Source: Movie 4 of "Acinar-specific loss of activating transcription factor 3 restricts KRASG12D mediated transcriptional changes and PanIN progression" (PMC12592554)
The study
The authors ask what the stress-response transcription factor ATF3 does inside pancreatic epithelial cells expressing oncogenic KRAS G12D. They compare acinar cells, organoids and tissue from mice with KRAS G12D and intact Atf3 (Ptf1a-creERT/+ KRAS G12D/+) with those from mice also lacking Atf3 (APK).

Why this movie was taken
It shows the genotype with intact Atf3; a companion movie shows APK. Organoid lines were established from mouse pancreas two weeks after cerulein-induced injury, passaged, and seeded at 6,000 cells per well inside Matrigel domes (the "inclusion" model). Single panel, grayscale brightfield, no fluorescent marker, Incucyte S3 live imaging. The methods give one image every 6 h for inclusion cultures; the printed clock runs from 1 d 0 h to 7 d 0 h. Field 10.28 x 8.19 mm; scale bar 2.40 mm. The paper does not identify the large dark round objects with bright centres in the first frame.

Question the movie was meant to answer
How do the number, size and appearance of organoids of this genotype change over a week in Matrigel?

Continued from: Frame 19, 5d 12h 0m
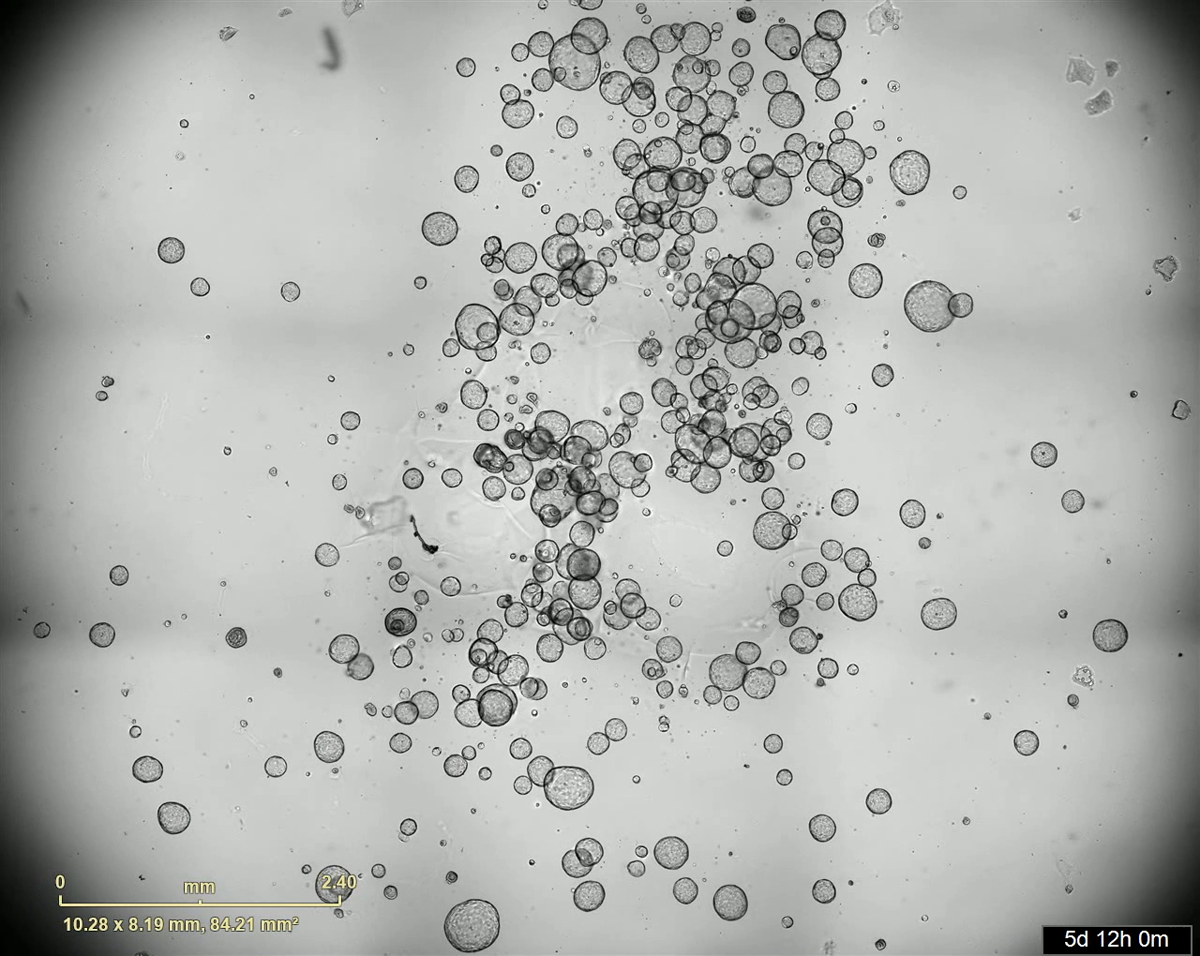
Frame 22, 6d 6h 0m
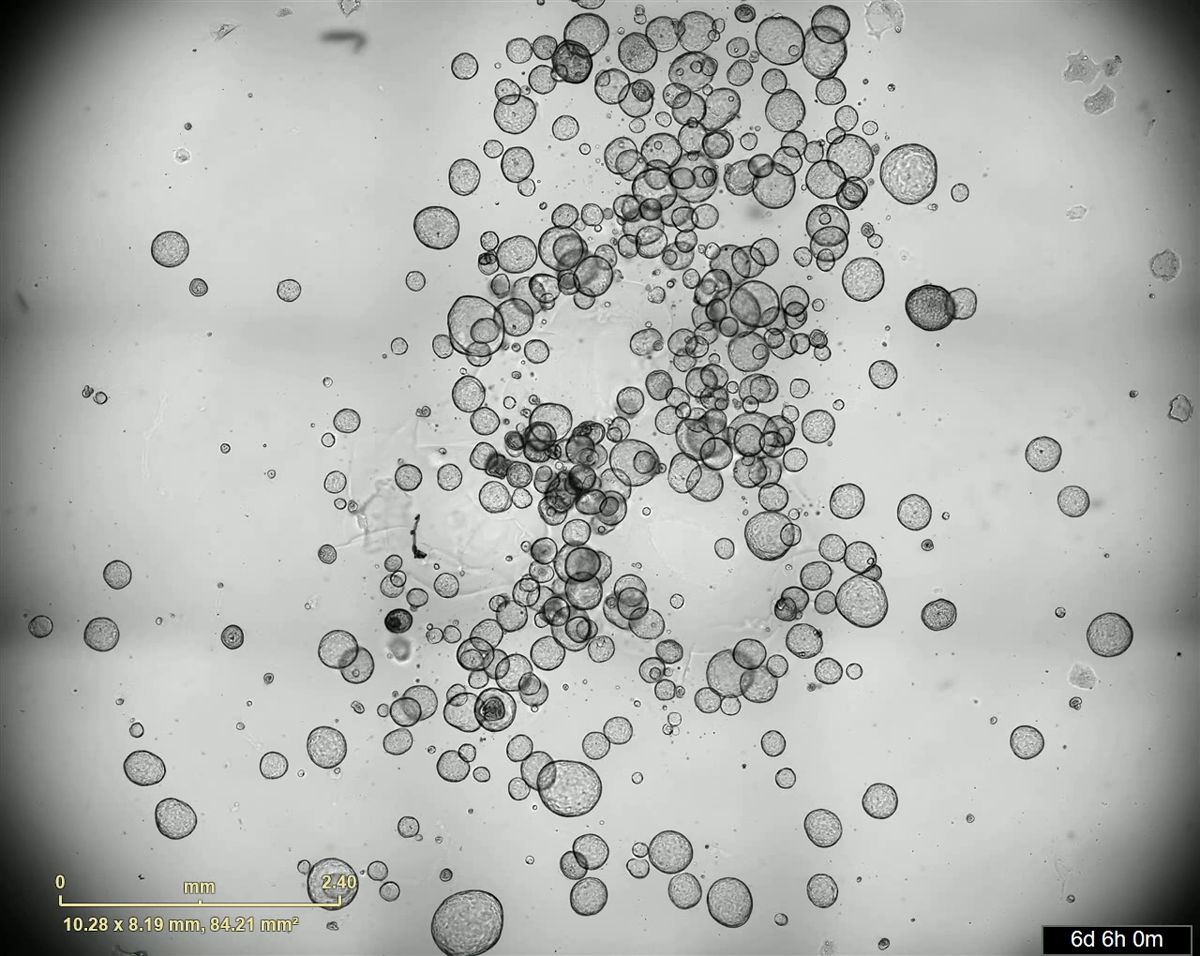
Inflation, collapse and refilling now run side by side, and collapse is reaching more of the large organoids. One at the top of the dense region swells to about 510 µm, darkens and drops to 400 µm by 6 d 0 h, then to about 360 µm. A large one in the crowded gap folds by 5 d 18 h. In the same step, one of two superimposed cysts at the lower left crumples while its partner stays smooth. The large isolated organoid swells to about 510 µm, then drops to roughly 400 µm in the next 6 h, losing about half its volume; its overlapping neighbour stays inflated, so the two lumens are separate. Some much smaller organoids also darken, so size alone does not set the threshold; wall strength and the balance of secretion against leakage probably matter.

Some collapses reverse. The folded organoid in the area vacated by the upper bubble becomes smooth and pale by 6 d 0 h and reaches about 260 µm. The first one to refill peaks near 280 µm at 5 d 18 h, then shrinks and darkens again, which fits repeated leakage and resealing. The lower-left collapsed organoids remain dark after 18-24 h, so a lasting loss of the seal or cell death is possible there.

Growth is becoming uneven. The organoid near the former upper bubble stalls at about 400-420 µm, while one at the upper right grows from about 370 to 505 µm, some 2.6-fold in volume. Separate organoids typically gain about 1.8-fold, down from about 2.4-fold.

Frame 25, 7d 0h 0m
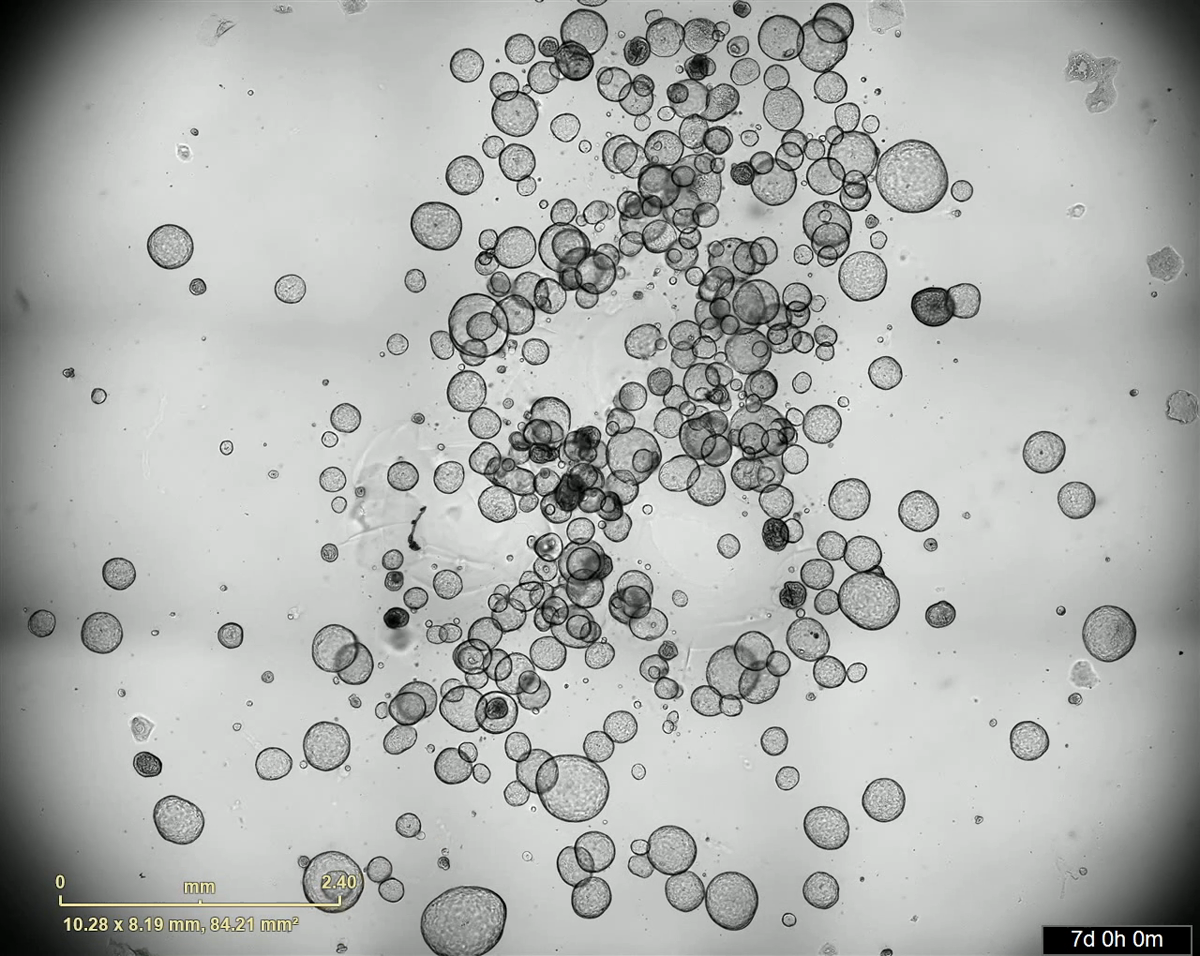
By day 7 the surviving cysts are still inflating, but more slowly, while wall failure keeps spreading. One of the largest intact ones, at the upper right, widens from about 505 to 620 µm, nearly twofold in volume. Separate organoids typically gain only about 1.4-fold, against about 2.5-fold in 18 h at mid-week, and the large one near the former upper bubble remains stalled near 400 µm. Rising wall tension, leakage or nutrient limits could each slow them.

A thin-walled organoid at the edge of the area once marked by the pale ring drops from about 430 to 260 µm within one 6 h step, by 6 d 12 h, and crumples into dark folds. A sparse one at the lower left shrinks and darkens over two steps, by 6 d 18 h, and several at the top of the dense region darken too. Folding without loss of the wall fits fluid escape. The earlier isolated collapse shrinks further, to about 350 µm.

Other collapses reverse. The organoid that crumpled in the area vacated by the upper bubble is now a smooth, pale cyst of about 300 µm, larger than before it collapsed, so its cells resealed the wall and kept secreting. The isolated one on the left pales and regains its earlier width of about 220 µm. Refilling is slow and seen in few; the collapsed bodies that stay dark may be unsealed or dying.

This genotype thus ends as mostly round cysts of very unequal size, with lagging specks and collapsed remnants. ATF3's role still needs the APK comparison.

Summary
KRAS G12D pancreatic epithelial cells with intact Atf3 grow in Matrigel from specks into hollow cysts. In the best-supported reading, cells divide to enlarge an epithelial wall while secretion inflates its lumen; brightfield cannot separate the two contributions. At day 1, units are scattered and mostly tens of micrometres across. Many round up by 1 d 18 h, and rims around paler centres are clear by 2 d 12 h. Thin-walled, mottled spheres dominate from about day 4. One sparse organoid below the dense region widens from about 90 µm (2 d 12 h) to 180 µm (4 d), 400 µm (5 d 12 h) and 600 µm (day 7). Neighbours mostly keep their places and outlines, so growth comes from expansion rather than migration or clear fusion. Typical volume gain per 18 h rises to about 2.5-fold at mid-week and falls to about 1.4-fold by day 7. From about 4 d 18 h, some cysts abruptly shrink, darken and fold, consistent with wall failure and fluid loss; most stay collapsed, but a few refill. The large discs were probably air bubbles.

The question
The movie answers partly. Separately resolved organoids wider than 60 µm rise from about one at day 1 to 100 at 2 d 12 h and 210 at 3 d 12 h; overlap then prevents an exact count, so the total is probably a few hundred. Size becomes very unequal: by day 7, many are 200-400 µm, the largest about 600-740 µm, and some specks never enlarge. Appearance shifts from specks (1 d), to small rimmed spheres (2 d 12 h), to smooth cysts (4 d, 5 d 12 h), to cysts mixed with dark, collapsed bodies (7 d). This describes one well of this genotype. The companion APK well also forms inflating cysts, dark folded bodies and flat patches, so none of these is exclusive to intact Atf3; single wells with different seeding cannot show ATF3's effect on their rates. Cell identity and viability are not reported.

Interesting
1. Collapse can reverse. At the edge of the area vacated by the upper bubble, one organoid shrinks at 4 d 18 h, refills to about 280 µm by 5 d 18 h and then shrinks again. A neighbour crumples at 5 d 6 h and ends as a smooth 300 µm cyst. The cysts that collapsed from 500 µm or so did not refill. Mouse pancreas organoids elsewhere show size oscillations, more often below 400 µm than above [PMC7903752]. Refilling is fairly certain; its dependence on size is tentative. Test with imaging every few minutes, a membrane reporter, luminal dextran and a death dye.

2. Flat, angular patches appear near the sparse field edge. The first spread from small round units by 2 d 12 h, and at least two more replace rounded organoids between 4 d and 7 d; neighbouring patches meet by day 7. Organoid cells may be reaching plastic and spreading as monolayers; stromal contaminants are an alternative. Confidence is moderate for spreading, low for identity. Test with focal stacks and E-cadherin, KRT19 and vimentin staining.

3. Isolated organoids grow as large as crowded ones, yet starting units diverge widely. Cell-intrinsic differences in proliferation or secretion probably contribute, with moderate confidence. Test with single-cell seeding, lineage barcodes, EdU and a CFTR inhibitor.

